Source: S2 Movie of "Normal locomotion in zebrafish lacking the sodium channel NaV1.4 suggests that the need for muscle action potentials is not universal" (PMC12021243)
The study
The authors use CRISPR-Cas9 to make frameshift mutations in both scn4aa and scn4ab, the two zebrafish genes that together encode the muscle voltage-gated sodium channel NaV1.4. They study the double knockout (called NaVDKO) to re-examine the role of muscle action potentials in contraction and movement.

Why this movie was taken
It is part of the behavioural tests of embryos. It shows a NaVDKO embryo at 4 days post-fertilization; S1 Movie is the wild-type counterpart. The trunk is touched with a plastic pipette to provoke an escape response, apparently in normal water (methylcellulose tests have separate movies). Single bright-field view through a stereomicroscope, greyscale, with no fluorescent marker. The methods give a high-speed camera at 1,000 frames per second; the file has 45 frames, but whether every recorded frame was kept is not stated. No clock or scale bar is visible in the frames supplied. A second fish lies at the right; the paper does not mention it.

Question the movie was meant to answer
How, if at all, does a fish with both NaV1.4 genes mutated move after a touch to the trunk?

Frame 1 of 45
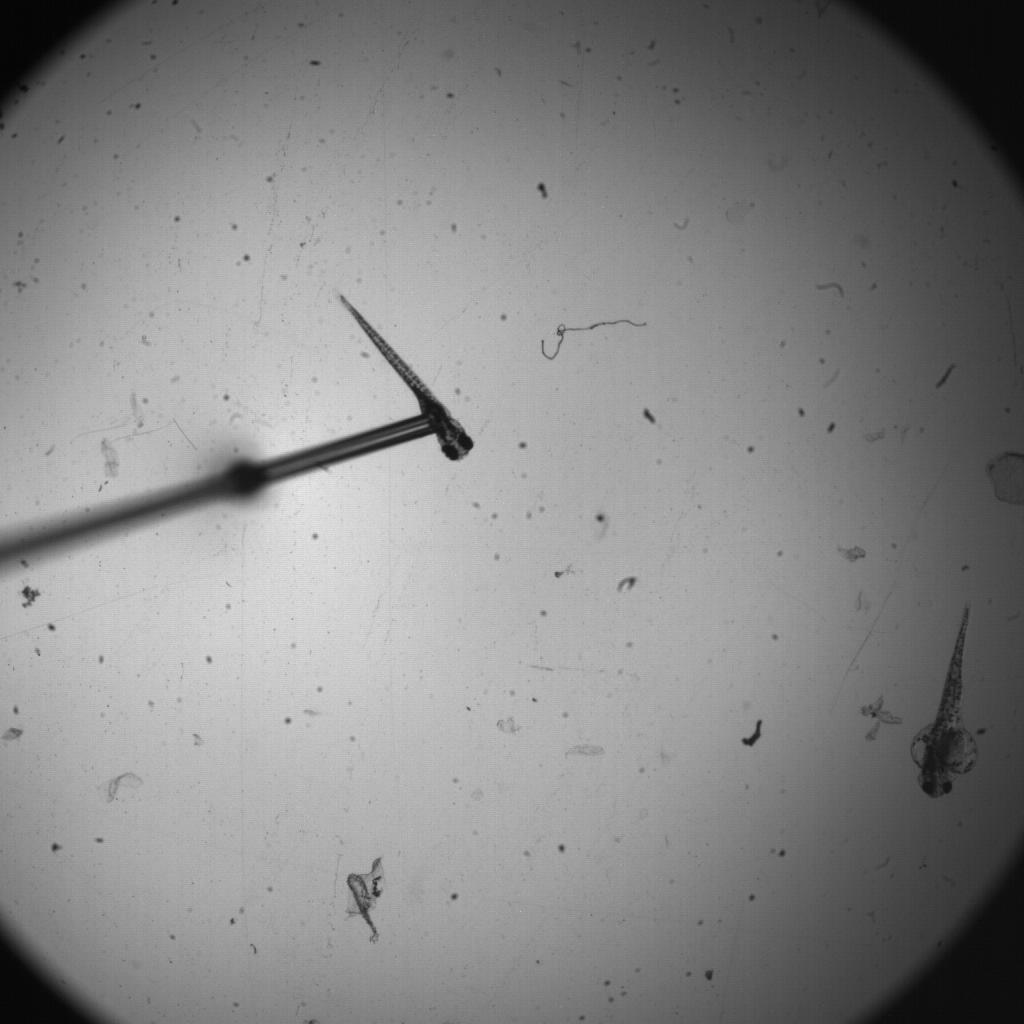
This larva is being asked whether its muscle can still power an escape when its fibres lack NaV1.4. Normally, touch to the trunk excites sensory neurons in the skin, which drive hindbrain escape neurons, including the Mauthner cells, and then spinal motor neurons on one side. Acetylcholine depolarizes the muscle at its synapses. NaV1.4 turns that depolarization into an action potential that spreads along the fibre and into the T-tubules, where CaV1.1 triggers calcium release through RyR1 and the myotomes shorten. The neurons use other sodium channels, so the command should still reach the muscle. What is in doubt is the last step. In other work, zebrafish fibres receive synapses at many points along their length, so synaptic depolarization alone might trigger contraction.

At present the mutant is at rest or has not yet visibly responded. The pipette tip meets its flank just behind the head, while the trunk and tail lie straight, with no bend on either side. Both darkly pigmented eyes are visible, so we see it from above, and side-to-side bending would show well. The straight, slender trunk suggests the body axis formed well without these channels. One still frame cannot show whether contact has just begun.

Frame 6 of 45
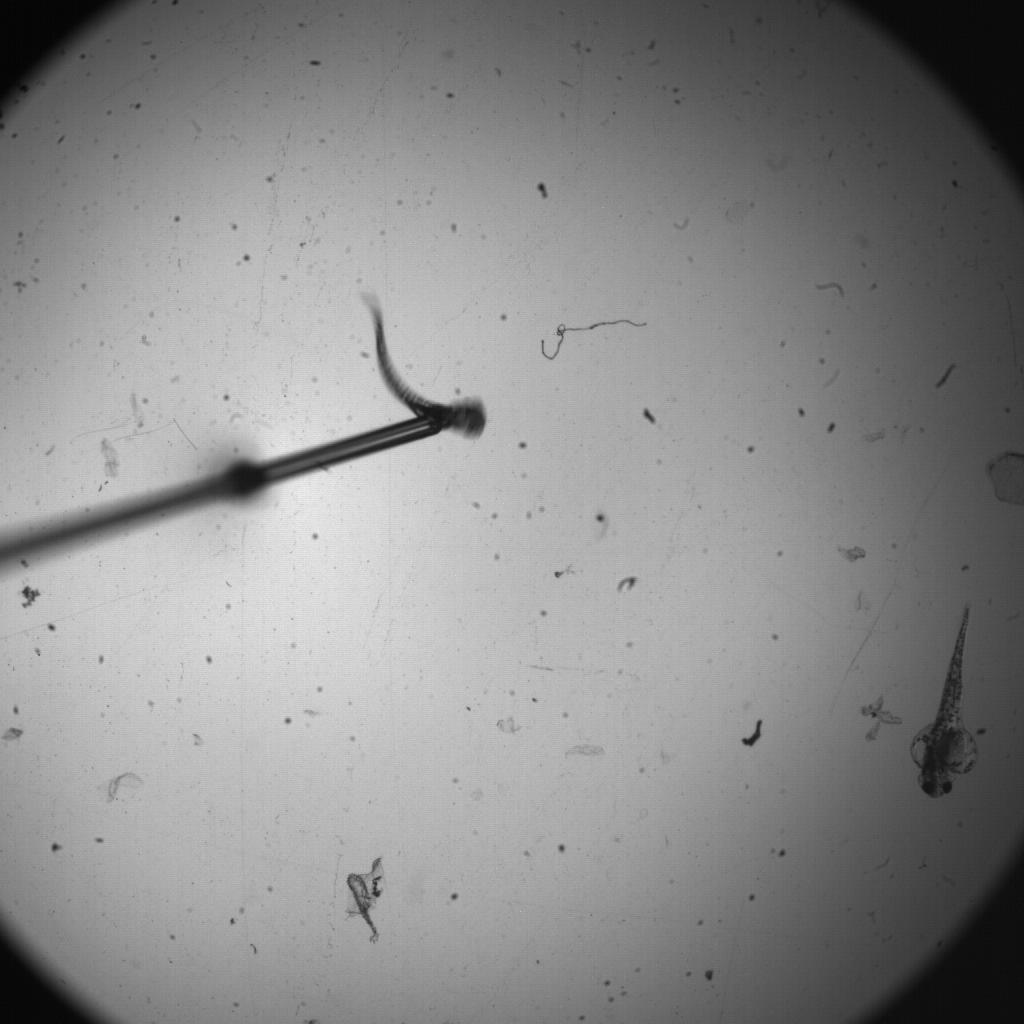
The mutant's muscle answers the touch: myotomes on the flank opposite the pipette shorten and fold the body into the opening bend of an escape. After staying straight through frame 3, the larva starts to curve at frame 4. By frame 6 the head has swung roughly 45 degrees away from the pipette and the trunk is deeply concave on the far side. The pipette stays still, so this is active contraction rather than a push. The tail tip trails and curls slightly back, probably from water drag.

Bending away from the touch fits the known Mauthner pathway, whose axon crosses to drive motor neurons on the opposite side, so the neural command seems intact. Without NaV1.4, synaptic depolarization at the many contacts along each fibre could probably engage CaV1.1 and RyR1 directly. Another residual sodium channel remains possible, since movement alone does not reveal membrane voltage. Whether the bend is as strong or fast as in wild type cannot yet be judged.

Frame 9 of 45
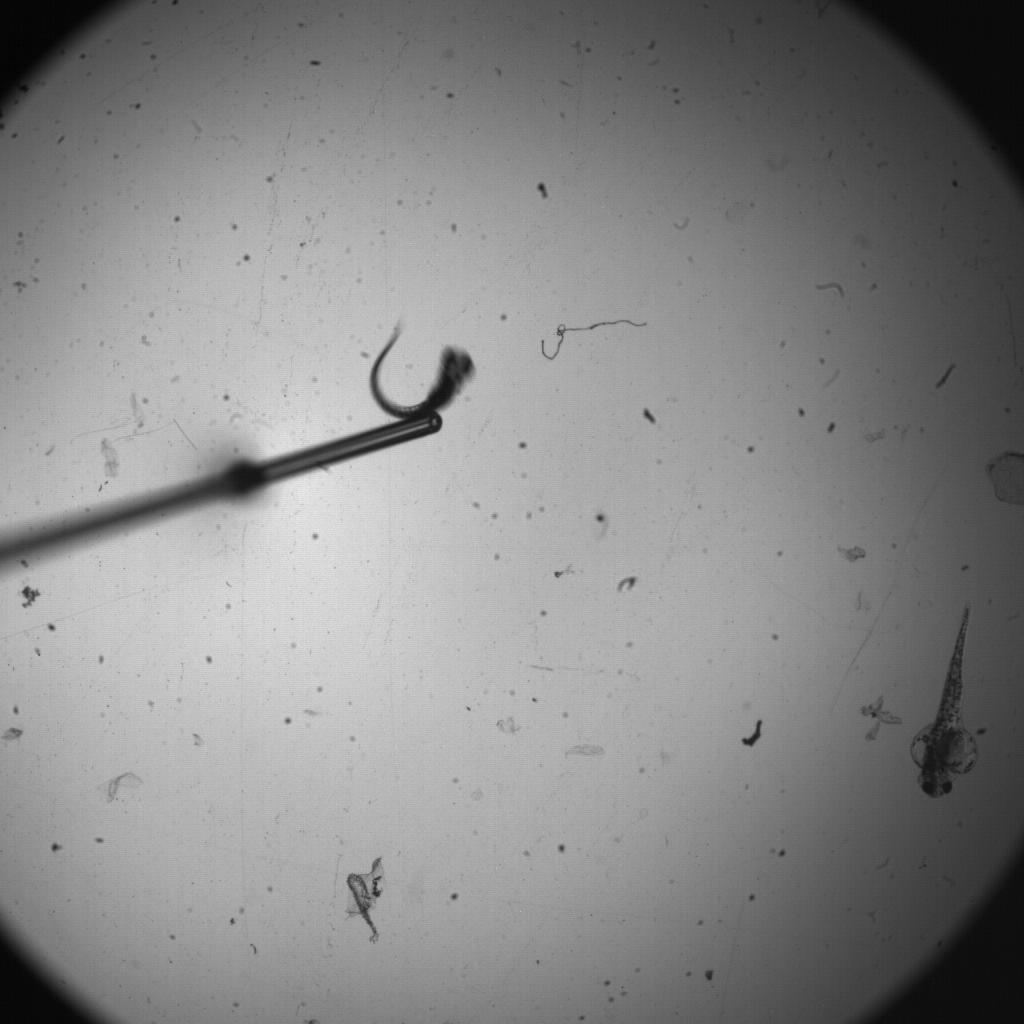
The mutant's muscle keeps shortening on the side away from the touch, tightening the opening bend into a full C. Over three frames the head turns roughly another 70 degrees, so it has now swung more than 120 degrees from rest, and the trunk's curve spreads tailward until the tail, which had been trailing, hooks round toward the head. Myotomes along much of the body are therefore pulling together on one side, with no counter-bend yet. This fits a Mauthner-type command that drives many segments almost together, while crossed inhibition (known from other work) keeps the opposite side quiet.

For the fibres, this means that without NaV1.4 enough calcium is probably still released in many segments to bend the whole trunk against water, not just twitch it. The lamp's flicker repeats every 8.3 frames, as a 120 Hz mains flicker would at 1,000 frames per second, so each frame is very probably 1 ms and the bend took about 6 ms. That speed points to fast fibres; in other work, larval escapes recruit fast muscle throughout the trunk (PMC11697752). The larva is turning more than travelling, as expected of this preparatory stage.

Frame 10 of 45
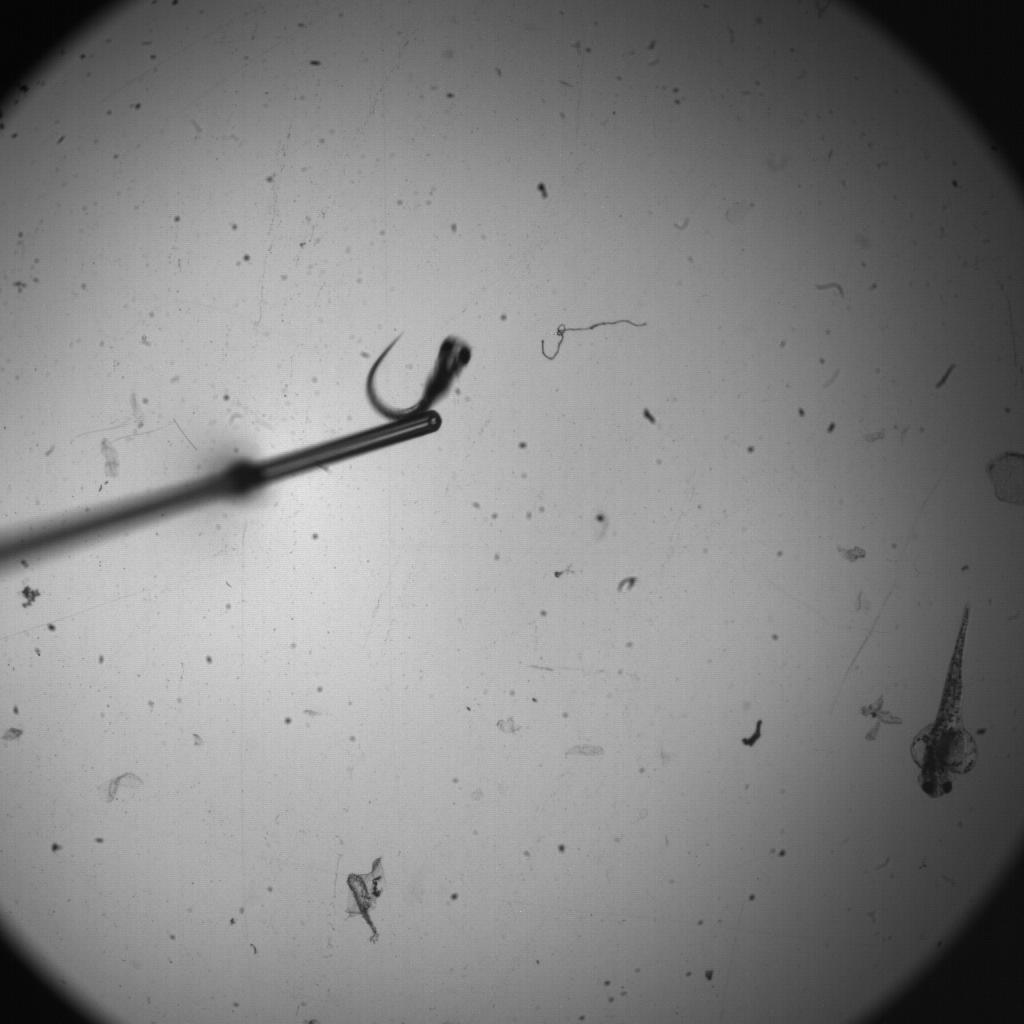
The mutant's muscle brings the C-bend to its peak and is about to change sides. In this single frame the head stops turning, or has just begun to swing back by a few degrees, while the tail stays hooked toward it. Head and tail tip are both sharper, which fits slowing. The curve is now concentrated in the mid-trunk and tail, and no segment yet bends the other way.

Slowing here would be expected as engaged myotomes meet the stiffness of the stretched flank and drag from the water, and as the command moves to the other flank. For fibres without NaV1.4, the stroke reached its full depth about 7 ms after the straight posture. The bend has held near its peak for only a millisecond or two, so its persistence does not show whether contraction is sustained or already fading. Whether the opposite flank can follow with a propulsive counter-stroke remains to be seen.

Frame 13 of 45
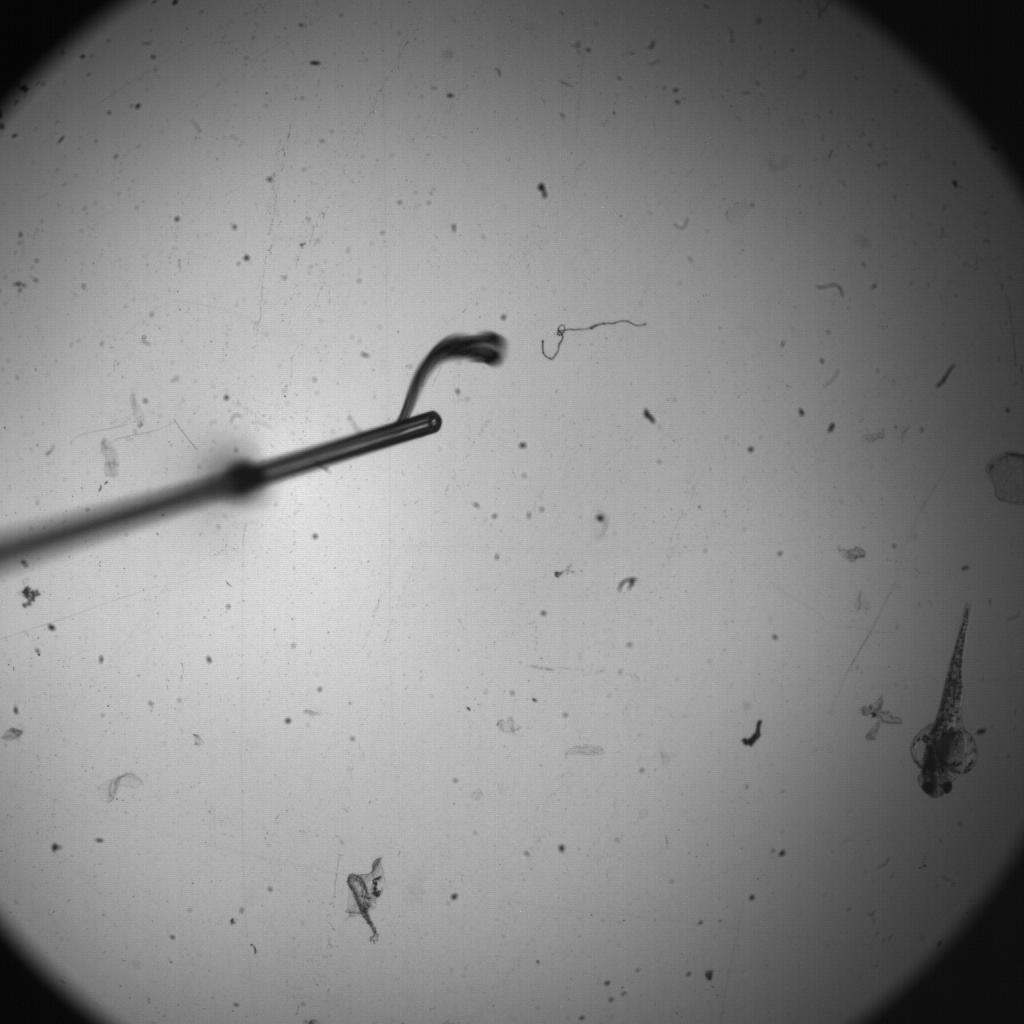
The mutant's muscle now delivers the counter-stroke: myotomes on the touched flank shorten, starting behind the head, and reverse the C-bend. At frame 11 the head is already swinging back. By frame 12 the front of the trunk curves toward the pipette side while the tail keeps the old bend, making an S. By frame 13 the head has turned back roughly 60 degrees and moved forward somewhat. Elastic recoil could help unbend the body, but recoil alone would not be expected to carry it well past straight, so contraction of this flank is probable.

The head-first reversal fits a tailward wave, the pattern that pushes water backward, with spinal circuits switching the active side. Fibres without NaV1.4 can therefore probably relax on one flank, as calcium is pumped back into the sarcoplasmic reticulum, while the other side is recruited. The tail is now largely hidden by the pipette, so whether the wave reaches its tip is unclear.

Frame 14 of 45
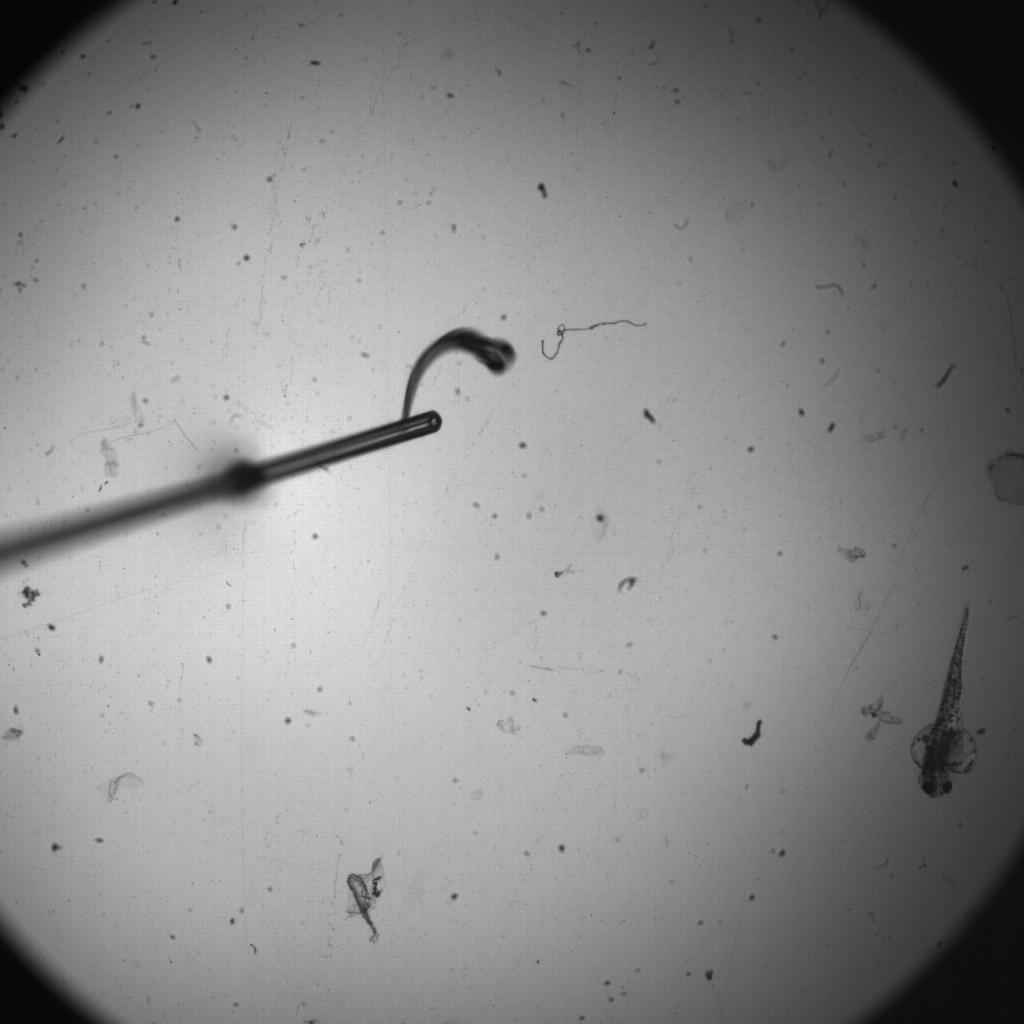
The mutant's touched-side myotomes keep shortening, deepening the counter-bend. In this one frame the head turns roughly another 30 degrees toward the pipette side, and the curve reaches further back, so the visible trunk now forms one smooth arch. Because the body is bending ever further past straight, this strengthens the case for active contraction over elastic recoil of the first bend, although some momentum and water forces may contribute.

The bend's tailward spread fits motor neurons being recruited from head to tail. A faint tail tip that showed beyond the pipette in frame 13, apparently still curled in the old direction, is no longer visible, so the old bend may be leaving the tail, but the pipette hides the outcome. Fibres lacking NaV1.4 probably still release enough calcium on this second flank for a large bend. The head mostly turns and advances only slightly, so strong propulsion is not yet shown.

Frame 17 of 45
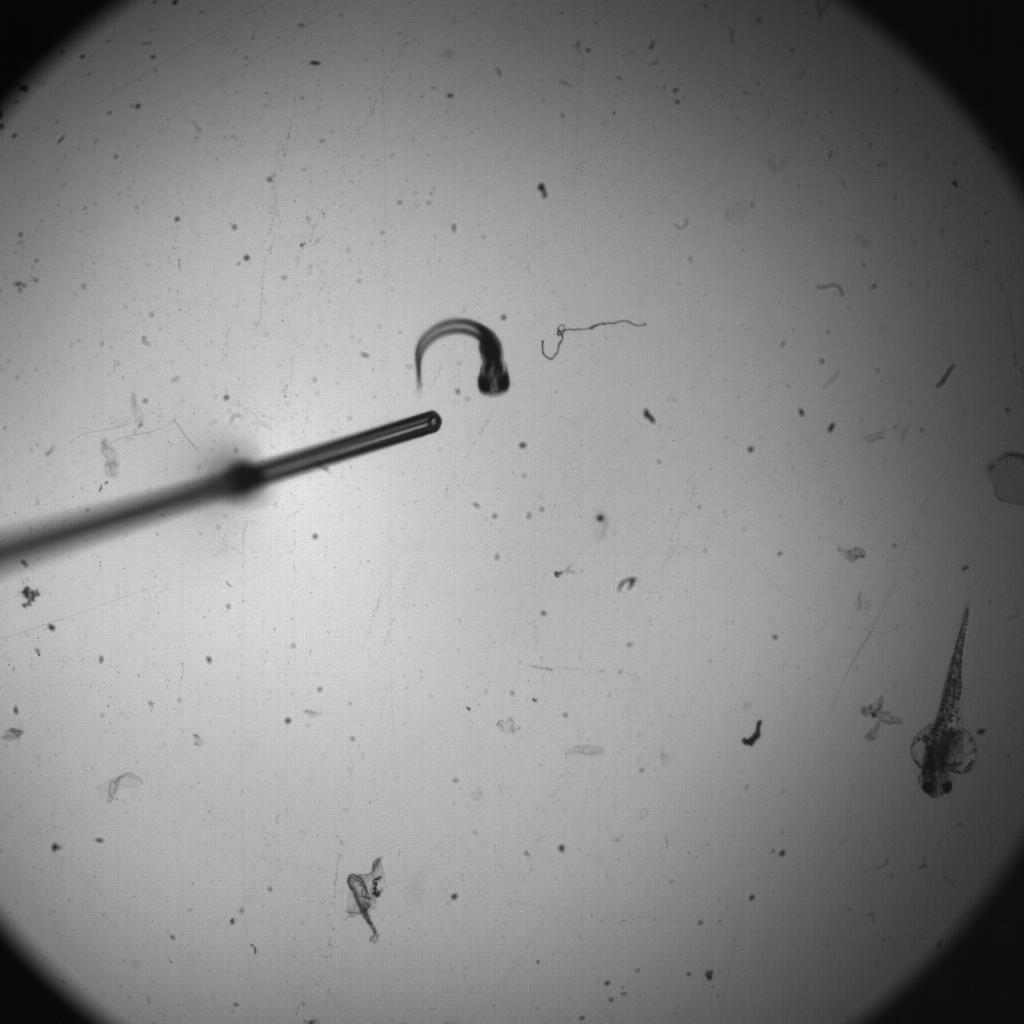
The mutant's touched-side myotomes complete a second deep bend, as large in shape as the opening C. Over three frames the head turns roughly another 60 degrees, mostly in the first two, until the body forms a U open toward the pipette. The tail, now clear of the pipette, follows the same curve, so the old bend has left it and the wave has reached at least most of the tail.

The bend now centres on the mid-trunk while the region just behind the head is straighter, as expected if front segments relax while those further back still pull. Fibres without NaV1.4 can therefore probably support a coordinated head-to-tail wave, with calcium release and removal timed well enough for both flanks to take turns. The head advances while the tail draws up behind it, suggesting a little forward travel along the curve, but the body as a whole has barely moved.

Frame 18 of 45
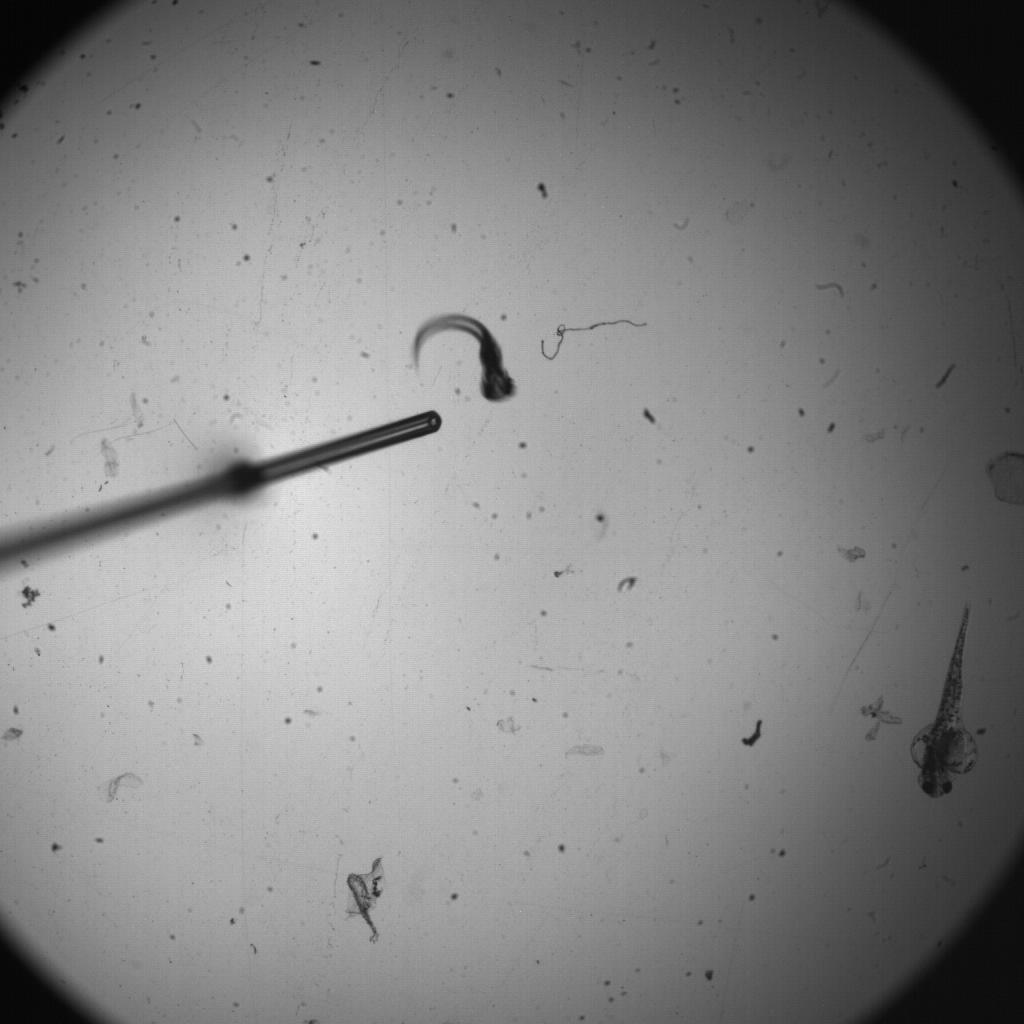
The mutant's swimming muscle starts to reverse again, opening what looks like a third bend while the second is still passing down the body. In this one frame the head turns back roughly 10 to 15 degrees, away from the pipette side. The region just behind it straightens and may just begin to curve the other way, but the mid-trunk and tail keep the touched-side bend.

The front touched-side myotomes are therefore probably relaxing as those on the opposite flank, which made the opening C, are recruited again. Recoil of the stretched flank could explain most of so small a turn, so the next frames must show whether it grows. If it does, fibres without NaV1.4 can be reactivated soon after relaxing, as rhythmic swimming by spinal circuits requires. The head edges forward as the tail tip draws up behind it, consistent with slight forward travel, though still far less than a body length.

